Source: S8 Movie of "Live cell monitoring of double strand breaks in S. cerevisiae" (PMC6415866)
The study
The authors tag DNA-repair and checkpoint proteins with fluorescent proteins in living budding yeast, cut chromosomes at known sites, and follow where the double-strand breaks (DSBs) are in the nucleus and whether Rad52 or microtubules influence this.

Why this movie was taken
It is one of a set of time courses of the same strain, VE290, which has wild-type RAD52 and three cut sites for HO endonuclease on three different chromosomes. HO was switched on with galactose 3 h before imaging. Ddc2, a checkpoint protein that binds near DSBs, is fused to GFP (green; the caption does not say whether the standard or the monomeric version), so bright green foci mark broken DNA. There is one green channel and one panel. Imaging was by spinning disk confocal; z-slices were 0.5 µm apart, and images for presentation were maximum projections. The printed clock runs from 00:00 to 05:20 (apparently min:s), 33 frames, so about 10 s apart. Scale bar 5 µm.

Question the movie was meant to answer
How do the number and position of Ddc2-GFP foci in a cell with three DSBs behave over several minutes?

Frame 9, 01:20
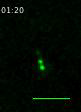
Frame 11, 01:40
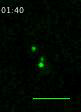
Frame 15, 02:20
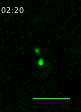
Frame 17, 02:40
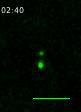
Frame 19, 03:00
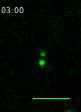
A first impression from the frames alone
One break makes a fast, reversible trip through the presumed neck while the other two stay behind. Seen: a faint patch at 01:20 becomes a compact third focus at 01:30. It reaches about 2.7 µm from the brightest focus at 02:00 and is back within about 1.2 µm by 03:00. The middle focus dims as the outlier appears, which fits one break leaving a shared focus. Known: Ddc2 loading follows resection, which is too slow to build a new focus in 10-20 s, and dynein acting on astral microtubules can move preanaphase nuclei into the neck. Inference: a thin part of the nucleus, or one chromosome arm, was pulled through the neck and recoiled during arrest. If so, physical separation of breaks may come from nuclear deformation rather than from chromatin diffusion.

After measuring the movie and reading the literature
A broken-DNA spot darts out and returns
In one arrested yeast cell, a third spot marking broken DNA appears within about 20 seconds, moves up to 2.7 micrometres from the main spot, apparently past the narrow neck between mother and bud, and falls most of the way back within about a minute.

The cause of this movement is untested: the movie has no marker for nuclear envelope, neck or microtubules. What can be seen is one excursion in one cell, and none in five other movies opened, of which only S4 and S9 are good tests.

A yeast cell with three cut chromosomes stops before anaphase and gathers Ddc2-GFP at its breaks. The S8 cell starts with two foci. From 01:20 a third appears, reaches 2.75 µm from the brightest focus at 02:00, and is 1.18 µm away at 03:00. The observation is real.

Brightness suggests that a shared focus came apart. The two starting foci have fluxes near 5.5k and 4.1k. In frames 10-14 the bright one is unchanged, and the other is replaced by two foci of about 2k whose sum averages 4.4k. The paper shows that focus brightness adds up with the number of breaks. Some measurements go against a clean split: in frame 9 the dimmer focus has not yet lost light although the patch is there, the total rises about 4%, and a trace of signal lies ahead of the pair in frame 8. Arrival from another depth is thus unlikely but possible. Which focus split is also unsure, since bright and dim exchange places between frames 7 and 8.

The outlier passes the dark gap between the lobes and stops 1.0-1.4 µm beyond. It moves out fast, then slowly, and comes back only partly, ending across the gap from the bright focus. Meanwhile the bright focus moves at most 0.34 µm per frame and the nuclear haze beside it stays in the lower lobe. So only part of the nuclear contents made the trip.

A nuclear protrusion through the neck is the best reading, by inference. In yeast arrested by a DNA-damaging drug, about 65% of large-budded cells have nuclei across the neck, 5% without dynein. Movement within an elongated nucleus, on nuclear microtubules or with a spindle pole, remains a strong rival.

The general claim that nuclear deformation separates breaks is not supported: nocodazole left focus number and the dynamic fraction unchanged, although rare long excursions were not scored separately in the parts read.

The paper cites S8 as focus splitting, without describing neck, distance, speed or return in the parts read. This is a single example of known break splitting, probably combined with known nuclear movement; what is new is the timed track of one focus. Envelope and neck markers in wild type and dyn1Δ would decide it.

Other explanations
1. Movement inside an already elongated nucleus, on nuclear microtubules or with a spindle pole: about 30%. For: in Fig 2A the end focus lies next to an Mps3 spot during a similar split; damage-induced nuclear microtubules move breaks directionally; a faint patch lies ahead of the pair in frame 8. Against: nocodazole did not change the dynamic fraction.
2. Random chromatin diffusion: about 8%. Against: about 2 µm in two steps while the bright focus moves at most 0.34 µm; one event cannot exclude it.
3. A focus already present at another depth: about 8%. For: frame 8 patch and frame 9 surplus flux; the slice number for time courses is not stated in the passages read. Against: the middle focus then loses about half its flux.
4. New Ddc2 focus or spontaneous lesion: about 3%. Same evidence for and against.
5. Two abutting cells rather than mother and bud: about 5%. Against: signal passes the gap and ends on both sides of it.
6. Compression, drift or a neighbour: about 1%.
The source focus is uncertain: bright and dim exchange order between frames 7 and 8, by rotation or by transfer of signal.

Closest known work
Nearest opened: PMC4572706 (passages). In yeast arrested before anaphase by the DNA-damaging drug KP1019, nuclei straddle the neck in about 65% of large-budded cells, 5% in dyn1Δ. Same: damage arrest, nucleus through the neck. Differs: drug rather than HO, histone and Spc42 markers, position scored, no break tracked.
PMC6415866 (source, opened): the same movie and the splitting of foci; no excursion or neck described in the parts read.
PMC6028458 (passages): nuclear microtubules move damaged DNA directionally; no neck in the passages read.
PMC7000754 (abstract) and PMC13751303 (abstract): microtubule-driven clustering, and nuclear shape fluctuations with local break mobility in a system with a vimentin cage. Not opened.
From memory, leads only: Dotiwala 2007 and Thrower 2003; not opened (a guessed id failed).
Left as new: one timed track of one Ddc2 focus out past a presumed neck and partly back.

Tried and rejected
Duplicate frames: none. Cell drift: upper lobe fixed over frames 1-9; later registration failed because the lobe faded and is not used. Independent new focus: disfavoured, not excluded, by flux. Haze around the outlier as a test for a protrusion: inconclusive. Three-component fits after frame 15: unstable, not used. Repeats: none in five movies, of which two are good tests. My earlier draft said that no signal lay ahead of the pair beforehand and that total flux excluded other depths; frames 8 and 9 do not allow either statement, and both are withdrawn.

